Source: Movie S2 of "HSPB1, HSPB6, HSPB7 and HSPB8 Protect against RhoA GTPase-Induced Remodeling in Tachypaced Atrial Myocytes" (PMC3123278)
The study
The authors use HL-1 cells, a line derived from adult mouse atria, as a culture model of the fast beating in atrial fibrillation. They pace the cells electrically at a fast rate (tachypacing) and test how small heat shock proteins (the HSPB family) influence the response.

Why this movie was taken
It shows HL-1 myocytes after 8 hours of tachypacing at 4 Hz, with no HSPB overexpression named in the caption; the paper's control group received an empty vector. It belongs to a set with a normally paced (1 Hz) movie and movies of cells overexpressing each HSPB member. Cells were loaded with the calcium dye Fluo-4-AM (green, brighter when calcium rises) and filmed live on a spinning-disk (Nipkow) confocal with a 40x objective at 37°C. According to the methods, cells were stimulated at 1 Hz during recording. Single panel, 200 frames. The caption gives 2 ms between images, but no clock is printed, so the real duration is unsure. No scale bar.

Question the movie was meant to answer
Does the calcium signal change over time in these cells after tachypacing, and if so how much, when and in which cells?

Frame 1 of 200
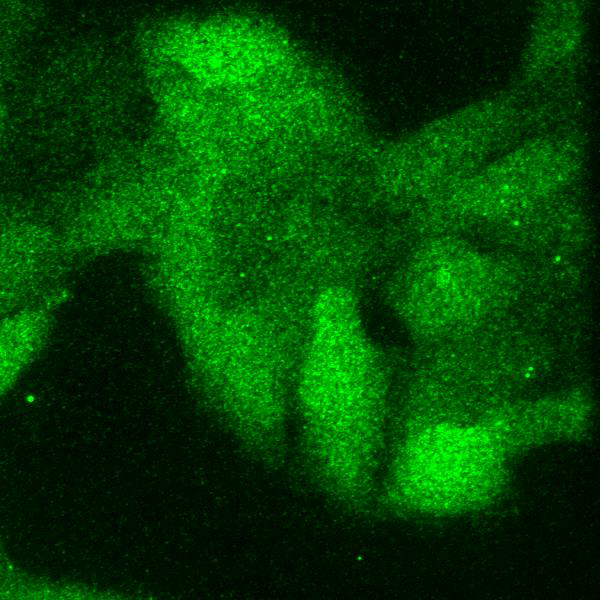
These HL-1 atrial myocytes lie in a contacting sheet with cell-free gaps, and Fluo-4 reports the free calcium that couples each action potential to contraction. In a healthy atrial myocyte, depolarization opens L-type channels, and the small calcium entry triggers ryanodine receptors to release much more from the sarcoplasmic reticulum. SERCA and the sodium-calcium exchanger then clear it, so Fluo-4 should brighten and fade with every paced beat, nearly together in cells coupled by gap junctions. These cells have been driven at 4 Hz for 8 hours. In other tachypacing work, such overload reduces L-type current and damages contractile proteins; the movie asks how much of the calcium transient survives when pacing returns to 1 Hz.

At this moment the myocytes hold a diffuse Fluo-4 signal with no obvious wave front. It differs greatly between neighbours: the spindle-shaped cell and the compact cell beside it are bright, while the broad, spread cells around them are dim. Higher resting calcium could explain this, but so could thicker cell bodies or heavier loading, since Fluo-4 is not ratiometric. The rounded brighter area within one dim cell is perhaps its nucleus or a thicker region. One frame cannot separate rest from a transient; only change within each cell can.

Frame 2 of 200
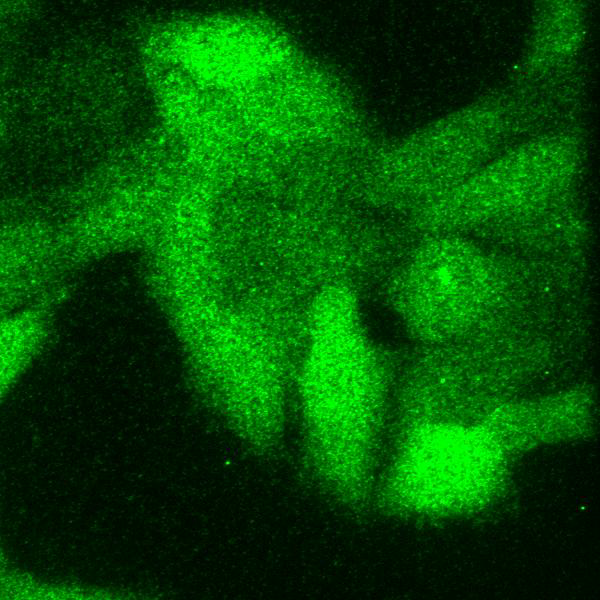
The myocytes show no calcium release that can be told apart over this single step. Fluo-4 is brighter everywhere by nearly the same proportion, about 16-20% in the spindle-shaped cell, the compact cell, the large upper cell and the broad, spread cells alike, and no front crosses from one cell to the next. A ryanodine-receptor release spreading through coupled cells could be synchronous, but it should differ in size between cells and between nucleus and cytosol. An equal step in every cell fits a change in illumination or detection better, so underneath it calcium is probably almost level. Level calcium need not mean rest: a cell at the crest of a transient, where release and SERCA uptake briefly balance, would look the same.

The small bright spot inside the rounded area stays in place and brightens with its surroundings. A fixed structure, perhaps dye trapped in an organelle, fits better than a calcium spark, which would rise alone.

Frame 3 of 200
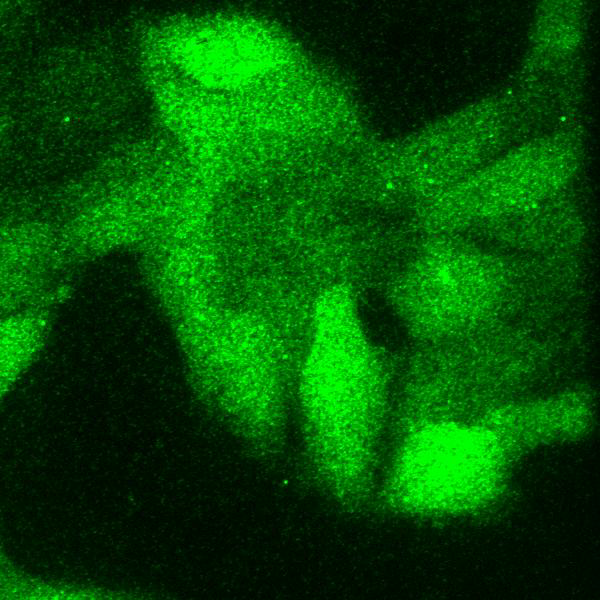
The myocytes hold calcium high and nearly level, as they would at the crest of a transient, when sarcoplasmic reticulum release has ended and SERCA has only begun to take calcium back. Fluo-4 changes by only a few percent in any cell: the oval at the thick end of the large upper cell, the compact cell and the spindle-shaped cell are slightly brighter, while the arm below the oval and the broad, spread cells are level.

The oval is probably a nucleus, since Fluo-4 often glows more strongly there than in the cytosol. In rat ventricular myocytes loaded with this dye, nuclear calcium rises after cytosolic calcium and falls more slowly [PMC6373492]. A nucleus still filling while the cytosol has levelled off would give this small difference, but one step within flicker cannot prove it. The cells have not moved detectably, so the sharper outlines come from brightness and noise, not from a twitch or a change of focus.

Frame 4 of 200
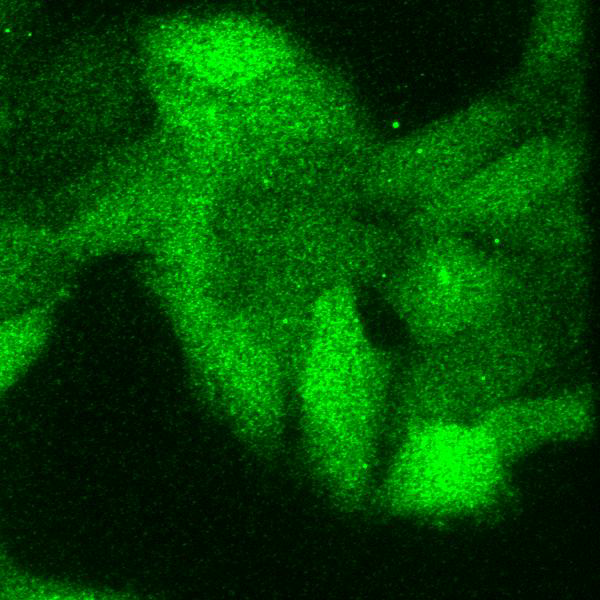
The myocytes keep calcium close to its crest while Fluo-4 falls in every cell at once. The broad, spread cells dim by roughly a tenth, as do the spindle-shaped cell, the arm and the oval of the large upper cell, and the compact cell dims somewhat less. SERCA and the sodium-calcium exchanger remove calcium over tens to hundreds of milliseconds and not at one fixed proportion in all cells, so most of this step is probably the same illumination or detection flicker that produced the earlier rise. With that shared swing averaged out, calcium has moved very little.

The spot in the rounded area persists in place, which supports a fixed structure. Other pinpoints come and go between frames, one of them over a cell-free gap, so such single-frame dots cannot be counted as calcium sparks.

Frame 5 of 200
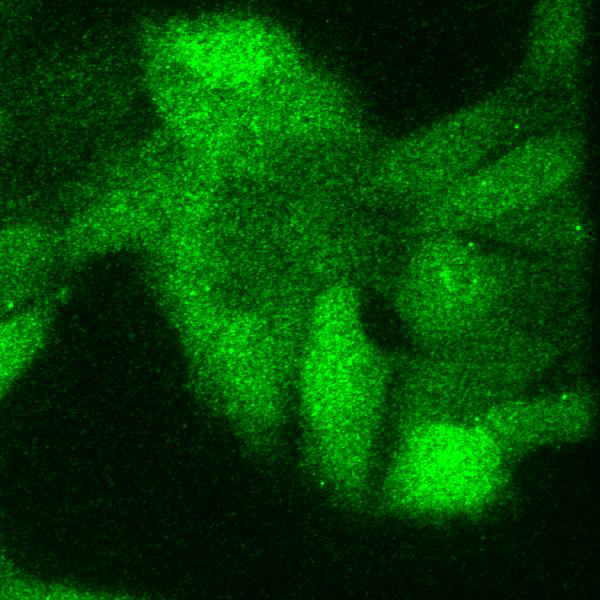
The myocytes may be starting to clear calcium after the crest of a transient. Fluo-4 falls in every cell, mostly through the shared flicker, but unevenly: the cytosol of the large upper cell and the broad, spread cells lose about 7-8%, whereas the oval in the upper cell and the core of the compact cell lose only about 3-4%. Slower clearance from a nucleus would give that order, because its calcium must leave through nuclear pores before SERCA can take it up. One step is too short to be sure of it.

Two elongated bodies lie above the rounded area, and the outer one, farther from the large upper cell, is the brighter. The rounded area has a clear border and could be a nucleus or a thick, compact cell body. Its spot resembles a small ring in this frame, but with so few photons a single-frame shape says little. The isolated pinpoints have all changed place, as expected of noise.

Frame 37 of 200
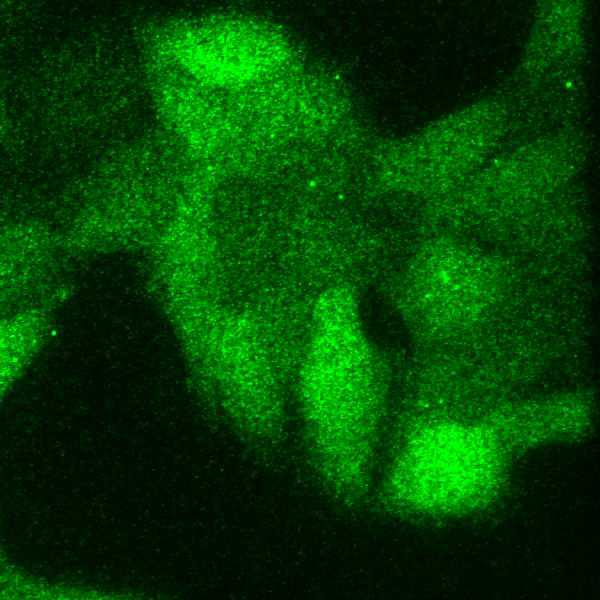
The myocytes complete one calcium transient and begin another. Fluo-4 decays in all cells to a trough near frame 24, then climbs to half its rise by about frame 27 and crests near frame 32. By now it has started down again, with SERCA and the sodium-calcium exchanger clearing what the sarcoplasmic reticulum released. Crest to crest takes about 30 frames. At 2 ms per image that would be some 17 beats per second, implausible here; if it is the 1 Hz pacing, each frame lasts about 33 ms. The rise is modest, roughly 40% over its trough in the upper cell's cytosol, and it is overlaid by a four-frame flicker shared by all cells.

Two places depart from the common beat. The outer elongated body above the rounded area has been fading since about frame 22 and has lost some 15-20% relative to its neighbours. The process running from the arm toward the left-hand neighbours barely joined this beat and is about a fifth dimmer. Lower local calcium, dye loss or slight movement of the body out of the optical section could each explain this.

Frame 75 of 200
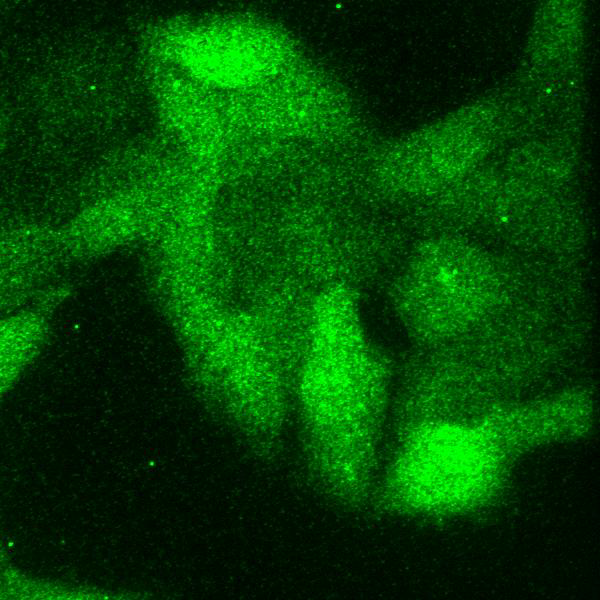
The myocytes finish the previous calcium transient, reach a trough near frame 54 and fire another, half-risen by about frame 57 and cresting near frame 62. At this frame they are part-way down the decay, about a third of the transient still above the trough. The crest matches the one before and the trough returns to nearly the same level, so each beat's calcium is cleared before the next and nothing accumulates detectably. The spread cells beat with the bright ones, with no visible wave crossing their contacts, as expected of cells paced or coupled together.

The outer elongated body has faded away almost completely, finishing by about frame 70; what remains in its place still brightens with the beat. The process toward the left-hand neighbours has done the opposite: it joined this beat strongly and regained its earlier brightness and outline. Loss and recovery in place, with neighbouring cells unchanged, argue against a focus shift of the whole field. A cell body moving through the optical section, a local calcium change or, for the body that did not recover, dye loss all remain possible.

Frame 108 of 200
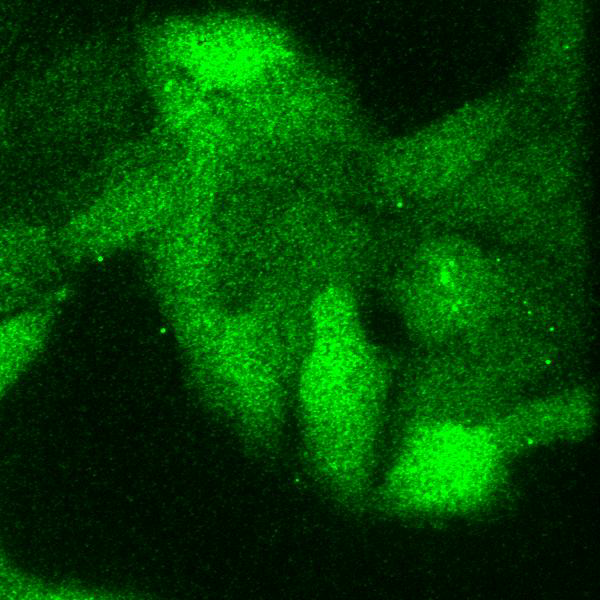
The myocytes fire one more calcium transient, rising to half by about frame 87 and cresting near frame 92, and are now three quarters of the way back to the trough. Its size and timing repeat the previous beats, so release still follows each beat without an evident strong-weak alternation. The rise is quick, about five frames, while half of the decay takes roughly ten, the asymmetry expected of ryanodine-receptor release followed by SERCA and exchanger clearance. The small, faster wavering of all cells over about four frames is separate: it keeps nearly the same proportion in every cell, so illumination or detection flicker fits it.

The oval in the large upper cell and the core of the compact cell rise some two to three frames after the cytosol and by a smaller fraction, which fits nuclei filling by diffusion from the cytosol. The rounded area with the spot instead rises with the cytosol, so a thick cell body now looks more likely than a nucleus. A fainter second spot beside the main one stays in place too, and a fixed structure fits both.

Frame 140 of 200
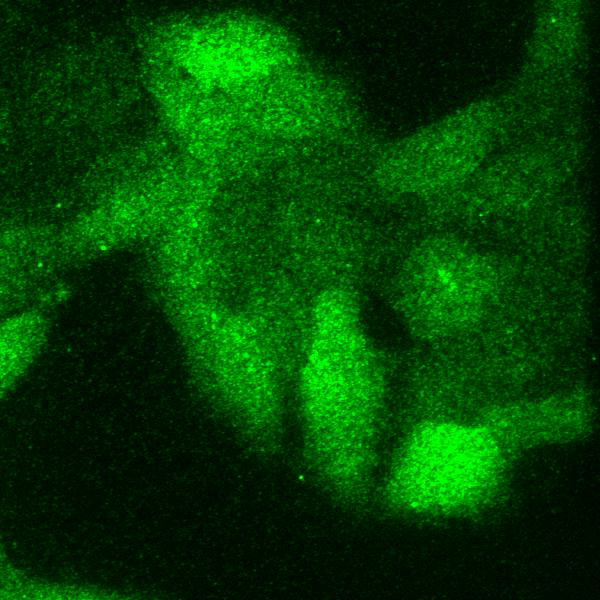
The myocytes fire a further calcium transient, half-risen near frame 117 and cresting near frame 122, and have almost returned to the trough by now. Crest and trough match the last beats, so there is no net build-up between beats. The spacing is again about 30 frames, which fits regular capture of an outside stimulus better than wandering spontaneous activity, although the stimulus itself is not recorded. The spread cells take part as fully as the bright ones: their Fluo-4 rises by about a third, more than in the spindle-shaped cell. The ranking of cells by brightness therefore says little about which ones release most.

The spindle-shaped cell keeps its length to within about 2%, so no clear shortening accompanies the calcium rise. Small local movements cannot be separated from the brightness change itself.

In the rounded area both spots persist, and the fainter one is distinct in this frame. This supports a fixed structure, perhaps trapped dye, over a calcium spark.

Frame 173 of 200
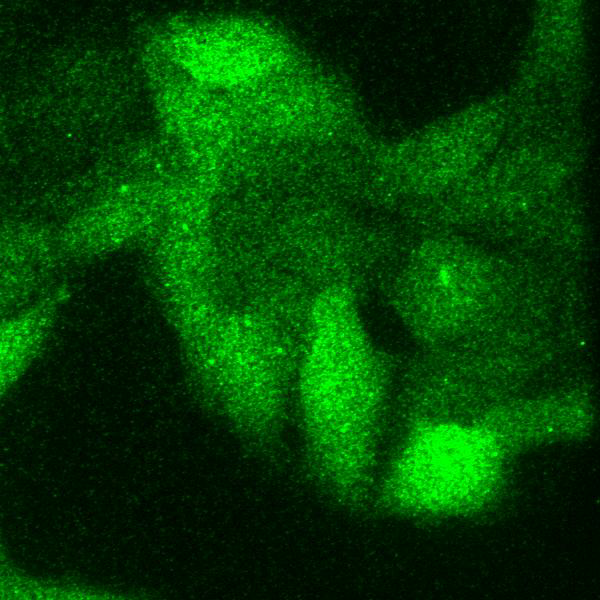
The myocytes fire another calcium transient, half-risen near frame 147 and cresting near frame 152, and have now run down to the trough that precedes the next beat. Every sampled cell shares it, including the spread cells and the left-hand neighbours, with no travelling front. At about 33 ms per frame, which 1 Hz pacing would imply, the rise takes roughly 0.15 s and half of the decay roughly 0.35 s. Fluo-4 falls through nearly the whole cycle instead of resting on a flat baseline. Slow SERCA or exchanger clearance could do that after tachypacing, and dye buffering could add to it.

The elongated body nearer the large upper cell is dimmer than at the crest because it too is late in its decay, so no focus drift is needed. The outer one has not recovered its early brightness. The four-frame wavering persists in all cells and is too fast and too uniform to be the paced transient. The main spot in the rounded area persists, again favouring a fixed structure over a spark.

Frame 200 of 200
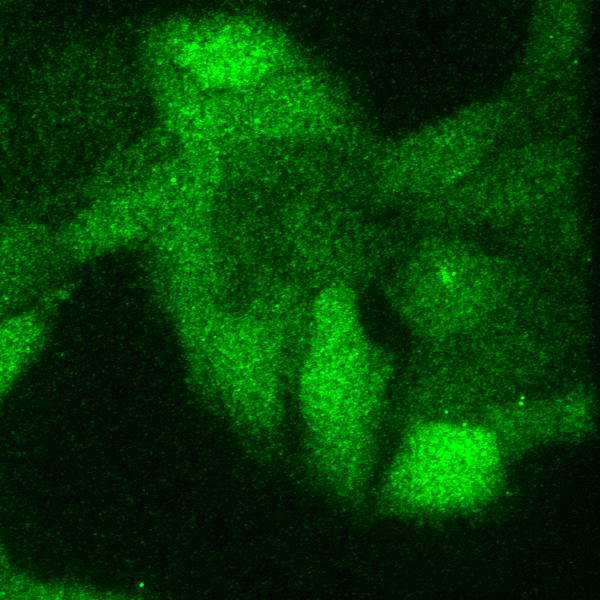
The myocytes end the movie at the trough after one last calcium transient, which was half-risen near frame 177 and crested near frame 182. Its crest is as high as the earlier ones, so the cells neither tire nor gain calcium from beat to beat during this recording. The compact cell, the spindle-shaped cell and the oval in the upper cell fade over the last frames as part of this decay, so their dimness does reflect calcium clearance, with the shared four-frame flicker on top. No front crosses cell contacts and the spindle-shaped cell keeps its length.

The transients stay modest, roughly 20-50% above the trough depending on the place. They are smallest in the brightest regions, where the oval and the compact cell's core come close to the brightest value the file can hold and so lose part of their peaks. Weak L-type triggering or reduced sarcoplasmic reticulum release would give small transients, but neither is measured here, and uncalibrated Fluo-4 cannot tell normal from raised calcium between beats.

The spot in the rounded area remains, still favouring a fixed structure over a spark.

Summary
HL-1 myocytes turn each paced depolarization into a calcium transient: L-type entry triggers ryanodine-receptor release, then SERCA and the sodium-calcium exchanger clear it. After tachypacing these cells still do so, weakly but regularly. The movie opens near the crest of one beat, and six more follow, half-risen near frames 27, 57, 87, 117, 147 and 177 and cresting about five frames later. Every sampled cell takes part, dim or bright, with no visible wave. Crests and troughs hold their level, so calcium does not build up.

The cycle lasts 30 frames. At 2 ms per frame this would mean roughly 17 beats per second, implausible for these cells. The 1 Hz control and the HSPB1 movie show the same cycle, so it is very probably the 1 Hz stimulus; frames are then about 33 ms apart and the movie lasts about 6.7 s. A separate four-frame flicker, up to about 9% either way and nearly equal in all cells, is probably illumination or detection.

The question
Yes, calcium changes, on every beat and in every sampled cell. Fluo-4 rises about 40% over its trough in the upper cell's cytosol, 25-50% in most other cytosol, and under 20% in the brightest nuclei, where clipping hides part of the peak. Averaged over the cells of each field, the rise is about 30% here, 160% in the 1 Hz control and 60% with HSPB1. It is also slower: about 5 frames to rise and 11 to half-decay, against 2 and 7 in the control. This fits other work in which tachypacing reduced HL-1 calcium transients [PMC6428932]. These are single fields with different brightness and background, so the direction is safer than the size. Stray light does not explain the beats: cell-free gaps change far less, and nuclei lag the cytosol.

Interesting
1. The oval in the upper cell and the compact cell's core rise two to three frames after the cytosol, about 0.1 s if pacing was 1 Hz, and by a smaller fraction. Nuclear calcium lags in ventricular myocytes too [PMC6373492]. The lag is fairly certain, the nuclear identity likely. A nuclear marker with unsaturated imaging would settle it.

2. An outer elongated body above the rounded area fades between about frames 22 and 70 and does not recover, while the process toward the left-hand neighbours dims near frame 27, nearly misses that beat and recovers by about frame 65. Both happen in place while other cells hold steady. Movement out of the optical section, dye loss or local calcium change could explain them; confidence in a cause is low. A calcium-insensitive dye and image stacks would separate these.

3. Fluo-4 falls through nearly the whole cycle, whereas control cells come closer to a flat baseline. Slow SERCA or exchanger clearance could explain this, as could dye buffering. The slow decay is fairly certain, its cause is not. Caffeine and SERCA block would test clearance.

4. A spot with a fainter companion persists throughout in the rounded area, which beats with the cytosol and is therefore more likely a thick cell body than a nucleus. A fixed structure or trapped dye fits better than a spark; Hoechst and calcium chelation could distinguish these.

